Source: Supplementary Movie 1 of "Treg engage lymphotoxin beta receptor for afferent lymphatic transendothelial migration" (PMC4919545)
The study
The authors transfer mouse Tregs into tissues and test whether lymphotoxin on the Tregs, and its receptor LTβR on other cells, play a part in their migration towards and into lymphatics. LTβRIg, a fusion protein, is used to block this interaction; MOPC21 is the matched control antibody.

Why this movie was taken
It is the control condition for live tracking in ear explants. Wild-type CD25+ natural Tregs, labelled with eFluor 670, were pretreated with MOPC21, washed and injected into the ear pinna of a C57BL/6 mouse. Lymphatic vessels were labelled by injecting Alexa 488 anti-LYVE-1. The ear was removed 4 h after cell injection and imaged at 37 °C. Green should be LYVE-1 and pale blue/cyan the Tregs (inferred from the dyes; no colour key is given). Single panel; confocal z-stacks 18–24 µm deep, one per minute for 30 min. Scale bar 80 µm; no clock printed.

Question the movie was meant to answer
How do control-treated Tregs near lymphatic vessels move over half an hour, in distance and speed?

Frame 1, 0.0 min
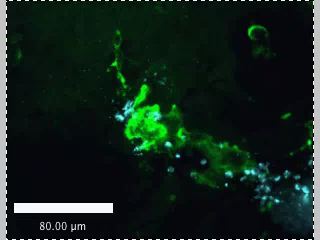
The system is mouse ear dermis, where transferred regulatory T cells leave tissue through lymphatic capillaries, the blind-ended vessels that drain toward the lymph node. In other work, T cells crawl through the matrix by amoeboid movement, are drawn to lymphatic endothelium by cues such as CCL21 and S1P, and squeeze through its loose, flap-like junctions. The study asks whether lymphotoxin on the Treg, signalling to LTβR on other cells, probably the endothelium, assists this. MOPC21 does not block that pair, so these Tregs should show baseline motility. Because the ear is excised, lymph flow is probably largely lost, and movement should depend mainly on crawling and local cues.

Four hours after injection, Tregs already lie among and against the lymphatics. LYVE-1 marks a dense, folded structure, perhaps a capillary end or bend, and a fainter segment leading from it toward a crowd of Tregs, whose hazy eFluor signal may be out-of-focus cells near the deposit. Several separate Tregs, about 5–6 µm across and rounded, sit beside the vessel. Ragged eFluor patches on the folded structure could be clustered cells or fragments, perhaps taken up by LYVE-1-positive macrophages. Overlap in this projection cannot establish entry, and one frame cannot show who is moving.

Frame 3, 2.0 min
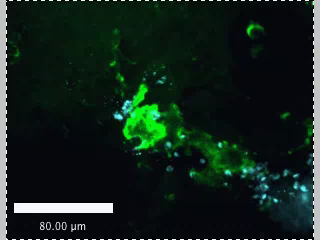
The Tregs near the lymphatic mostly hold their positions over these two minutes. The separate rounded cells beside the vessel shift by only about 1–2 µm, and much of that matches a small shift of the LYVE-1 structures themselves, so net crawling is probably below 1 µm/min. T cells in other tissues often crawl at several µm/min, but they also pause, and two minutes is too short to tell a pause from lasting arrest. Their round outlines, with no clear leading edge or trailing uropod, fit cells that are not strongly polarised. They may be held by adhesion to matrix or endothelium, or slowed by excision.

The ragged eFluor patches beside the folded vessel also stay put, which fits clustered, trapped or engulfed material better than crawling cells. A Treg at the edge of the fainter segment looks brighter, while the thin LYVE-1 strand and the patch on the folded vessel's lower rim fade. A slight focal shift could explain all three, so none shows entry.

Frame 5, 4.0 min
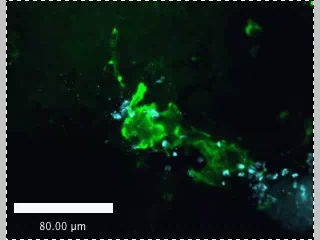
Most Tregs near the lymphatic remain almost stationary, but one or two now make short steps, which suggests that crawling is uneven rather than absent. Where the fainter LYVE-1 segment meets the Treg crowd, one cell separates from its neighbour and shifts about 3–4 µm farther over the segment, beyond the small drift shared by the tissue. That is roughly 1.5–2 µm/min if it is the same cell throughout, slow for a T cell.

Beside the folded vessel, another Treg moves about 1–2 µm toward the LYVE-1 wall, looking broad and pale at 3 min and then compact and bright. This could be brief spreading and contraction as it probes the endothelium or matrix, but a change in depth would look similar. Neither cell is shown entering the lumen.

The ragged eFluor patches stay fixed to the vessel. The thin LYVE-1 strand sharpens again while the folded vessel dims, supporting focal drift over remodelling.

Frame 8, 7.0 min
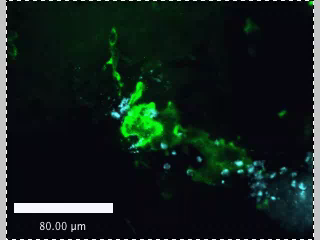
The Tregs still make small, brief steps rather than sustained runs. The cell just below the folded vessel shifts about 2 µm away from its LYVE-1 wall between 4 and 5 min, against the small tissue drift, then stays there. This looks like local probing or repositioning under adhesion, with no lasting pull toward the vessel. Where the fainter segment meets the crowd, the larger Treg edges about 1–2 µm farther along the segment and looks elongated, which could mean polarised crawling. Its slow pace suggests that grip or confinement limits it. Most separate neighbours stay round and nearly fixed, so motility differs between cells.

No Treg is clearly seen crossing the endothelium. The folded LYVE-1 structure brightens and reveals a notch at its lower rim, while the fainter segment and a Treg on its upper edge dim. These opposite changes fit a slight depth shift better than remodelling or entry. The ragged eFluor patches keep their positions, again consistent with trapped or engulfed material.

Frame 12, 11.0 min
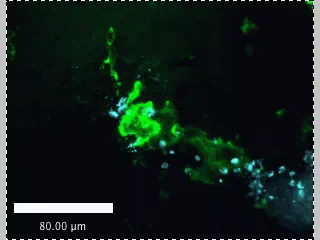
The Tregs stay in slow, local exploration, and the few that move still take small steps. The Treg below the folded vessel returns about 1 µm toward the LYVE-1 wall, mostly between 7 and 8 min, and is paler around 10 min before brightening again. This recovers part of its earlier retreat, so it is probably tethered, extending and retracting against matrix or endothelium, though a depth change could produce the same look.

Where the fainter segment meets the crowd, the larger Treg creeps another 2 µm or so along the segment, about 0.5 µm/min. Its outline alternates between longer and rounder from minute to minute while it keeps advancing, so it has not clearly lost polarity or stopped. It has kept roughly one direction, unlike its back-and-forth neighbour, which suggests slow crawling against adhesion or confinement.

The other separate Tregs and the eFluor patches move mainly with the tissue, which drifts about 2 µm. No cell visibly crosses the endothelium. Being next to a lymphatic therefore does not ensure rapid entry, even in controls.

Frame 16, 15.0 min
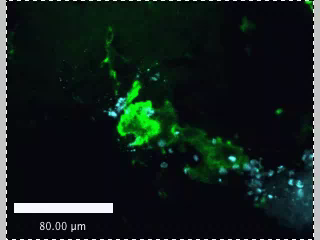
The Tregs remain in slow, local exploration, and the clearest net movement is still where the fainter LYVE-1 segment meets the crowd. The larger Treg creeps on at an unchanged pace, about 2 µm beyond tissue drift or nearly 0.5 µm/min, and now lies over the dimmer interior of the segment, inside its brighter LYVE-1 margin. Such steady, slow progress suggests crawling against strong adhesion or confinement. A smaller neighbour advances about 2.5 µm behind it. If this is the same cell throughout, it has crept about 6 µm since the start, from unlabelled tissue just outside the segment onto its LYVE-1-positive margin. That is the clearest approach of a Treg to the vessel so far, but overlap in a flattened stack does not show that it crossed the wall.

The Treg below the folded vessel makes no net step and turns broad and pale from 12 min. Nearby Tregs dim too, while eFluor fragments above the vessel sharpen, so this pallor is probably a depth change, which weakens my earlier reading of spreading and contraction.

The compact eFluor signal within a LYVE-1 hook between the folded vessel and the fainter segment becomes clearer. It could be a Treg held against endothelium, but it has been there since the start and barely moves, so entry is not shown.

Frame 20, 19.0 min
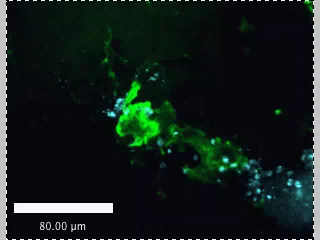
One Treg now breaks from slow exploration into a short, directed run, so at least some control cells remain able to crawl well after excision. The larger Treg on the fainter LYVE-1 segment makes no forward progress until 16 min, then moves steadily away from the crowd and toward the folded vessel. It covers about 5.5–6 µm in three minutes beyond tissue drift, nearly 2 µm/min and about four times its earlier creep. The run still leads along the segment but turns from the previous heading, so it resembles a pause-and-go cycle, perhaps after adhesion loosens or a path opens, rather than a steady pull along one line. The cell becomes rounder as it goes, so outline alone is a poor guide to motility here. Whether it crawls inside the lumen or on the outer wall cannot be told.

The smaller neighbour behind it lengthens back toward the crowd at 16–17 min, then draws up and brightens with about 1.5 µm of net advance, probably extending and retracting. The Treg below the folded vessel changes from round to tapered without a clear net step, which could be local probing. Other neighbours stay put; some brighten while others and the thin LYVE-1 strand dim, probably from another depth shift. The eFluor signal in the LYVE-1 hook remains fixed.

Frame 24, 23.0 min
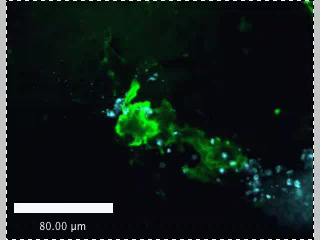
At least one Treg keeps crawling, but it has slowed and turned: movement now runs more across the fainter LYVE-1 segment than along it. The upper of the two bright rounded Tregs there, probably the cell that made the earlier run, advances in small successive steps, about 3–3.5 µm in four minutes beyond tissue drift, or roughly 0.8 µm/min. Its lower neighbour shifts about 1–1.5 µm the other way, mostly after 21 min, so the two separate. Opposite paths within one vessel segment argue against flow carrying both cells and fit individual crawling, perhaps steered by local adhesion or gaps in the matrix. The moving cell could be in the lumen or on the wall, so entry remains unproven.

The Treg below the folded vessel becomes compact and bright again without a clear net step. It returns to this look repeatedly, so the change probably reflects depth or turning in place. The cell in the LYVE-1 hook, the ragged eFluor patches and most neighbours stay fixed.

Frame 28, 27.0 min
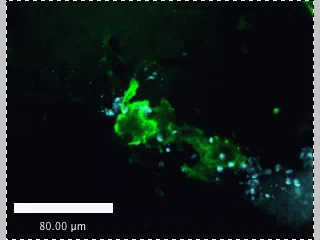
The Tregs return to pausing and local probing, with no new sustained run. The Treg below the folded lymphatic edges about 1.5 µm toward the LYVE-1 wall by 25 min, slips back, then shifts about 2.5 µm toward it in the last minute and looks elongated in that direction. In total it moves about 3 µm beyond tissue drift, roughly half its own length, which only brings it back to where it lay at the start, before its early retreat. A tethered cell reaching toward the endothelium and drawing its body after it would do this. A change in depth could contribute to the shape, since the folded vessel has been dimming while the fainter segment has not, but its nearest neighbour stays within about 0.5 µm, so tissue drift does not explain the shift.

On the fainter segment, the upper bright Treg that crawled earlier now steps back and forth by about 1–1.5 µm a minute and ends less than 2 µm from where it was, consistent with a renewed pause. The smaller neighbour at the segment's margin loses a little of its advance. The cell in the LYVE-1 hook and the larger ragged eFluor patches stay fixed. The probing Treg reaches the vessel's edge, but crossing into its lumen is not shown.

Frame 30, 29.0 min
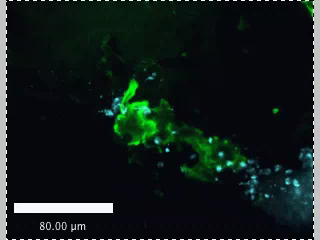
The Treg below the folded lymphatic draws back, so its approach to the vessel was a brief reach rather than the start of a crawl. It stretches at 28 min and is compact again at 29 min, having moved about 2.5 µm away from the LYVE-1 wall beyond tissue drift. That undoes most of the preceding approach and leaves it within about 1 µm of its place at 23 min. Repeated advance and retreat over 2–4 µm fits a cell anchored to matrix or endothelium that keeps probing, though depth could still contribute to its changing outline. No crossing is shown.

On the fainter segment, two bright Tregs shift only about 1–1.5 µm, close to their earlier jitter. The LYVE-1 hook cell and the larger ragged eFluor patches stay fixed. Most control Tregs near these lymphatics have therefore spent the 29 minutes paused or probing in place, and only one has made a clear run, with a smaller neighbour creeping onto the vessel margin more slowly.

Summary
In skin, Tregs crawl through matrix to blind-ended lymphatic capillaries. In other work they are guided by cues such as CCL21 and S1P before squeezing between endothelial cells, and lymphotoxin on Tregs acts through LTβR on that endothelium (PMC8065509). Here, control Tregs already lie beside and over LYVE-1-positive vessels at 0 min, and most stay paused. Once tissue drift is subtracted, the separate rounded cells below the folded vessel keep almost the same spacing to 29 min. The Treg closest to that vessel probes in place, retreating and returning over 2–4 µm and ending about 2 µm from its start.

The clearest migrant starts at the crowd's edge of the fainter segment. It advances by 4 min, creeps at about 0.5 µm/min until 15 min, runs from 16 to 19 min, and then slows. By 23 min it overlies the dim middle of the segment, and it moves little afterwards. A smaller neighbour creeps from just outside the segment onto its LYVE-1-positive margin, mostly by 19 min. No endothelial crossing is resolved.

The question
The movie answers this partly. The clearest migrant covers about 16 µm net beyond drift if its identity holds, averaging roughly 0.6 µm/min. Its run at 16–19 min reached nearly 2 µm/min, below the 4–5 µm/min reported for T cells in steady-state skin (PMC8161367). The follower covers about 8 µm, with less certain identity. Most traceable neighbours show only about 0–2 µm net. Control Tregs are therefore mostly slow or paused, with few stop-and-go migrants. The companion RatIgG2a control looks similar: most traced signals move about 1 µm or less, and a few move 3–7 µm. In the companion LTβRIg explant one Treg beside a vessel wandered about 14 µm away in 9 min and later came back, so blockade did not abolish crawling there. One explant each, few cells, flattened depth and uncertain tracks prevent a population speed or a test of lymphotoxin's role, and entry cannot be judged.

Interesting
1. The clear migrants overlie the LYVE-1 segment or join it, while separate cells in unlabelled dermis stay put. Endothelium may support crawling, although Tregs in the LYVE-1 hook and on the segment's upper edge also stay fixed. Confidence is low to moderate. Three-dimensional tracking with a second endothelial marker, with and without CCR7 or integrin blockade, would test this and separate lumen from outer wall.

2. The larger ragged eFluor patches remain attached to the folded vessel throughout; fine fragments at its lower rim fade after about 15 min, probably with depth. They may be dead Tregs or debris taken up by LYVE-1-positive macrophages, or trapped cell clusters. Their immobility is clear, their identity is not. Viability dye with F4/80 or CD206 staining would distinguish these.

3. The explant drifts about 9 µm, more than most Tregs move, and slows with time. It probably shifts in depth too: after 15 min the folded vessel dims by about a third while the fainter segment does not, which uniform bleaching would not produce. Tissue relaxation or stage movement could cause both. Tracking collagen by second-harmonic imaging, plus fixed beads on the stage, would separate the causes and correct Treg speeds.

